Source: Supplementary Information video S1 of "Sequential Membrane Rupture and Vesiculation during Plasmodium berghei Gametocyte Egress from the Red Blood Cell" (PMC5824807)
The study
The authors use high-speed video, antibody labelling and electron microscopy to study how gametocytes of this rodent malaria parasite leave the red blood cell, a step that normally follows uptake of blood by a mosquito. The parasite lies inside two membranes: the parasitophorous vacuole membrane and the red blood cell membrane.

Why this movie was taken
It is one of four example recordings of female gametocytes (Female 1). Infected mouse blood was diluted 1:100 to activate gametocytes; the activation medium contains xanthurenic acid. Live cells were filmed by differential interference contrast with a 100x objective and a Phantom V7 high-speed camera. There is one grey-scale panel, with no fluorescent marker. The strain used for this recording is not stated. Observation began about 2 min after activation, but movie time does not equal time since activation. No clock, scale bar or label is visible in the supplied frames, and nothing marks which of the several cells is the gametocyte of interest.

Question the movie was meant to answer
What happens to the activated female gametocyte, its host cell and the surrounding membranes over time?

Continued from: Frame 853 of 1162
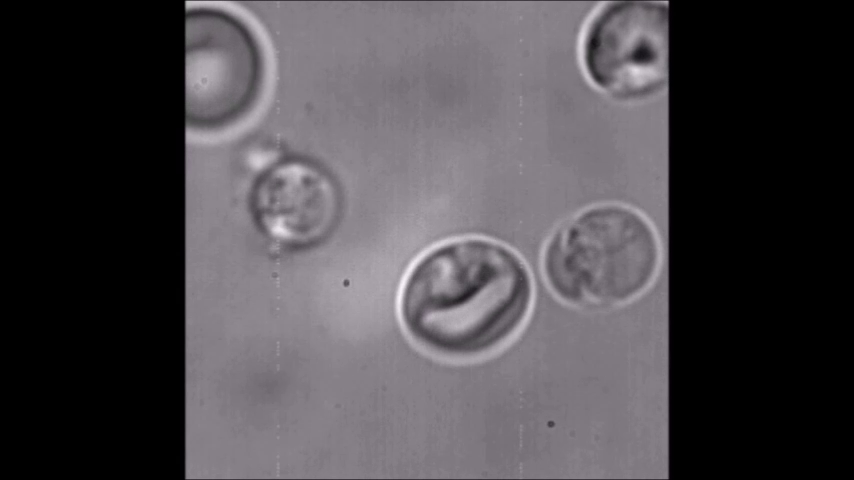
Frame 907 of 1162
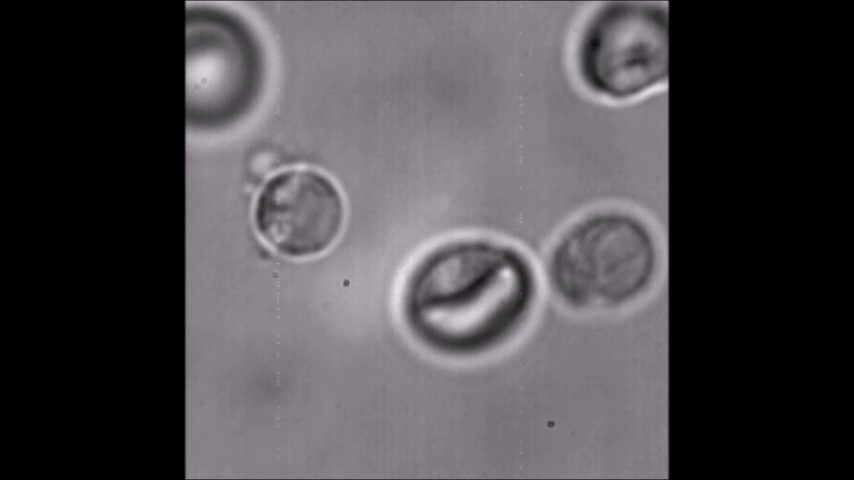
The released gamete remains intact, with its opened envelope still attached as rounded vesicles. It moves only slightly further from the neighbouring uninfected red cell. An abrupt refocus midway, then a slower focus shift, sharpens the gamete's smooth circular edge while the other cells' halos broaden, so the gamete probably lies at a different height from them. In this plane the tuft resolves into one larger, pale, vesicle-like lobe with a smaller one beside it. This fits host membrane, perhaps with vacuole membrane, that has curled or sealed into vesicles, though focus alone may have revealed the shape.

The lower fragment again sits just outside the gamete's margin, so its apparent shift onto the body was probably optical. Granules cluster toward the side with the remnants, leaving the opposite cytoplasm smoother.

The right-hand parasite remains enclosed. A rounder inner boundary appears and its clefts fade mostly with the refocus, so neither shows rounding up or vacuole rupture.

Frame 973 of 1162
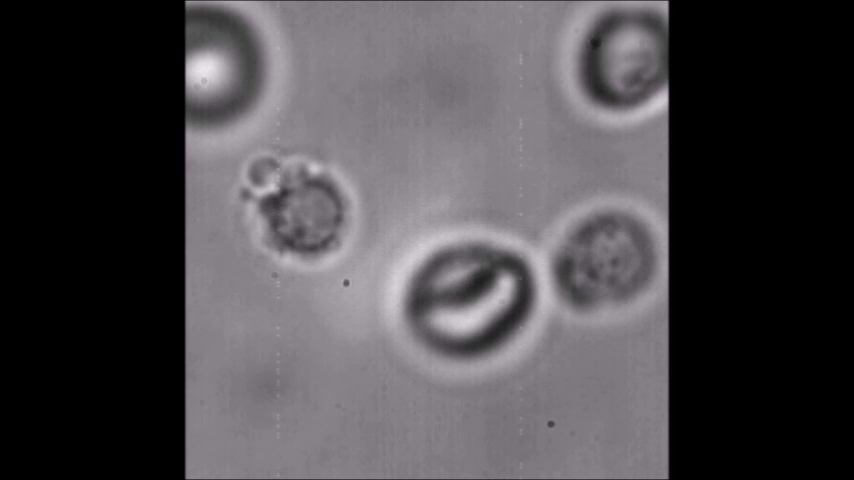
The released gamete is still intact and carries more envelope vesicles than I described last time, although the interval probably changes which plane is seen more than the membranes themselves. Focus jumps early and then shifts gradually, altering every cell. The pale lobe beside the gamete fades, then returns in the same place as a round vesicle with a dark rim. That contrast reversal fits a thin-walled, closed vesicle, probably resealed host membrane, perhaps with vacuole membrane. A smaller vesicle lies beside it, and other lobes follow the adjacent gamete margin, so the envelope remnants seem to spread over part of the surface rather than hang from one point. The gamete's edge also looks beaded and its body smaller, but both arrive with the refocus, so neither shows blebbing or shrinkage.

The right-hand parasite remains enclosed. Its crescent boundary fades while granules, perhaps haemozoin, appear across its body, suggesting that they lie at several depths, not only along that border.

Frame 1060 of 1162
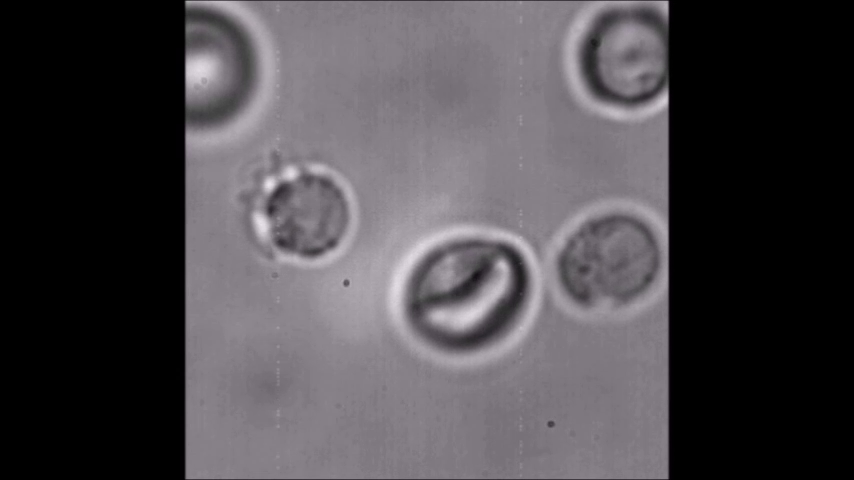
The released gamete keeps its envelope remnants, and nothing in this interval suggests further fragmentation or shedding. Its vesicles hold their arrangement at first, then fade to faint outlines in the same place as every cell's halo tightens, so they have most likely gone out of focus rather than burst. In this plane, bright patches line the gamete margin on the side where they sit, supporting host membrane, perhaps with vacuole membrane, adhering at several points over that part of the surface. The gamete's edge becomes smooth again and its body regains its earlier size, confirming that the beading and apparent shrinkage were optical and its own plasma membrane is probably intact.

The right-hand parasite is still enclosed. Its rounded border, granules beside the host crescent and lower cleft return with focus, so they are stable features rather than new signs of egress. The central cell's smaller compartment now shows mottled contents beside the fold; this could be a parasite or just uneven red cell thickness.

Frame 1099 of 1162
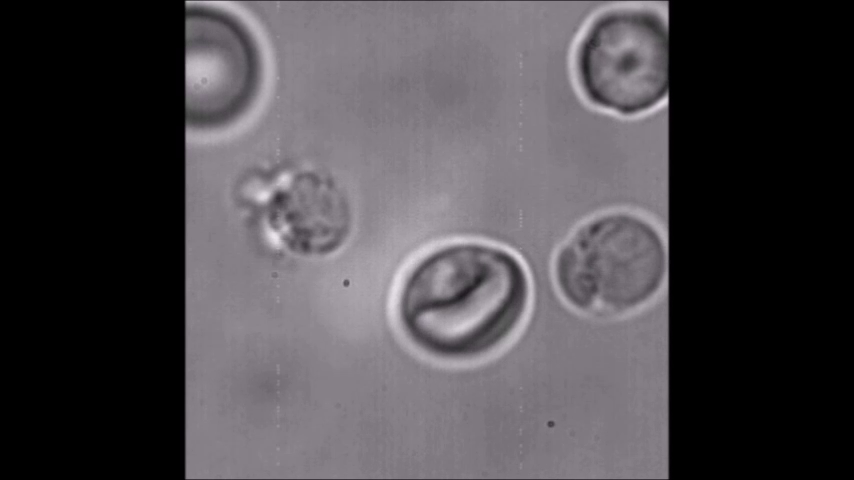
The released gamete still carries its vesiculated envelope, and the vesicles that faded last time are intact. As focus shifts gradually, the pale lobe reappears in the same place, first as a faint round outline and then as a bright lobe joined to the gamete margin, with bright patches beside it. This confirms that the fading was optical rather than bursting, and supports host membrane, perhaps with vacuole membrane, staying anchored long after egress. The gamete's opposite edge becomes faint and beaded as it did before with refocusing, so this is not evidence of lysis.

The right-hand parasite remains enclosed. Its granules, probably haemozoin, again line a distinct border with the host crescent, and a shallow indentation marks the host outline at the upper end of that border. The parasite and crescent may meet there in a real fold, but its appearance with focus gives no sign of rupture. The central cell's mottled patch persists through the shift, making an internal structure somewhat more likely, though not specifically a parasite.

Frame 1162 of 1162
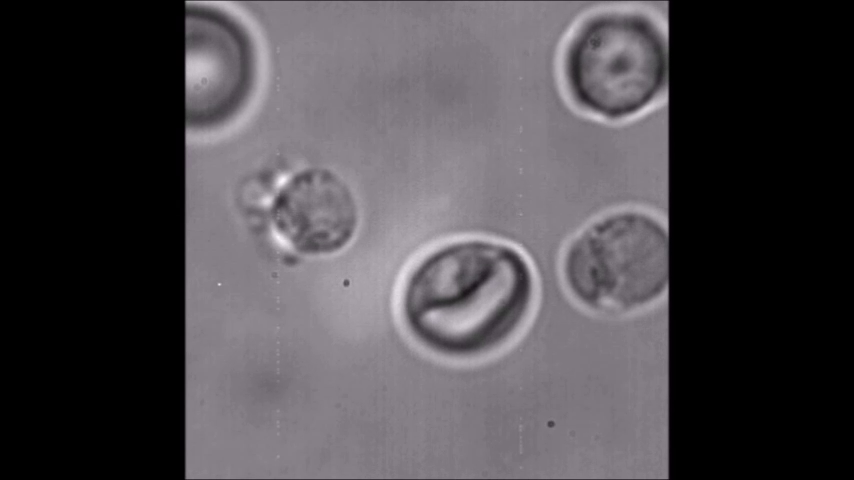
The recording ends with the released gamete intact and still carrying its opened envelope, with no further breakup or shedding seen. Its edge grows fainter and more beaded, then abruptly turns smooth and round as the other cells' halos broaden, so the beading was optical and not lysis. The vesicles dim to thin round outlines in the same places, bright patches stay along the adjacent margin, and a small dark fragment sits at the lower edge. Host membrane, perhaps with vacuole membrane, is therefore probably anchored at several sites. Egress here was a sudden opening followed by long retention of vesiculated remnants, which might hinder fertilisation until shed, though that is not tested.

The right-hand parasite has not egressed; its host drifts partly out of view but stays closed where visible. Its granules and lower cleft change with focus. It may be a slower or unresponsive gametocyte, or another parasite stage, and DIC cannot decide between these.

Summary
A female gametocyte must cross a vacuole membrane and the host red cell membrane before it can be fertilised. In other work, mosquito-gut cues trigger cGMP and calcium signalling and vesicle discharge, and the vacuole membrane usually breaks first. No clock is shown, so I give frame numbers. From frame 1 to about 445, the left granular parasite, already compact and rounded, sat inside a closed, offset envelope without obvious swelling. By frame 447 a single gap had opened in that envelope, on the side standing off the parasite. By about frame 465 the rest of the rim had drawn in, and a pale lobe had emerged at the gap. From 520 to 1162 the free parasite stayed round and drifted from the neighbouring red cell. It carried the original remnant, a cluster that became a flat plate, and separate patches that became a tuft and vesicles. Later changes in these remnants mostly followed focus. A weakened spectrin-actin skeleton probably let the host membrane retract and vesiculate, but DIC does not show the molecules. The right-hand parasite stayed enclosed, and its host remained closed wherever it was visible.

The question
Partly answered. The activated parasite, presumably the gametocyte of interest, escapes intact after its host envelope opens at one site and then draws in rapidly. Vesicle-like remnants stay attached. Frames 445 (closed), 449 (gap), 463 (rim gone, lobe at the gap), 853 (tuft) and 1162 (several lobes and patches) show this best. The movie does not show when the vacuole membrane breaks, or whether the lobe extruded at the gap is vacuole or host membrane. The first remnant lies at the opening. The later tuft is a second remnant roughly a third of the way round the gamete, and does not mean that the cell turned over.

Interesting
1. The left host may have lost some haemoglobin before opening. The space inside its rim is about as pale as the medium in frame 1, unlike the uninfected cell, but by frame 178 it is a somewhat darker band, so focus strongly affects this. Early pores or prior digestion by the parasite are possible. Confidence is low, because thickness also sets contrast. Absorption imaging near 415 nm with fluorescent dextran entry would test it.

2. The remnants stay attached at several sites on the gamete through frame 1162, with no piece seen to leave. Adhesion there could restrict male access to the surface. Attachment is fairly certain, its effect unknown. Labelling host and vacuole membranes, then comparing fertilisation of gametes with and without remnants, would test this.

3. Two parasites in the same medium behave differently: one egresses while the other stays enclosed. The second may be slower, immature or another stage. The difference is clear, its cause uncertain. Sex- and stage-specific reporters combined with calcium imaging would separate failed signalling from failed membrane rupture.

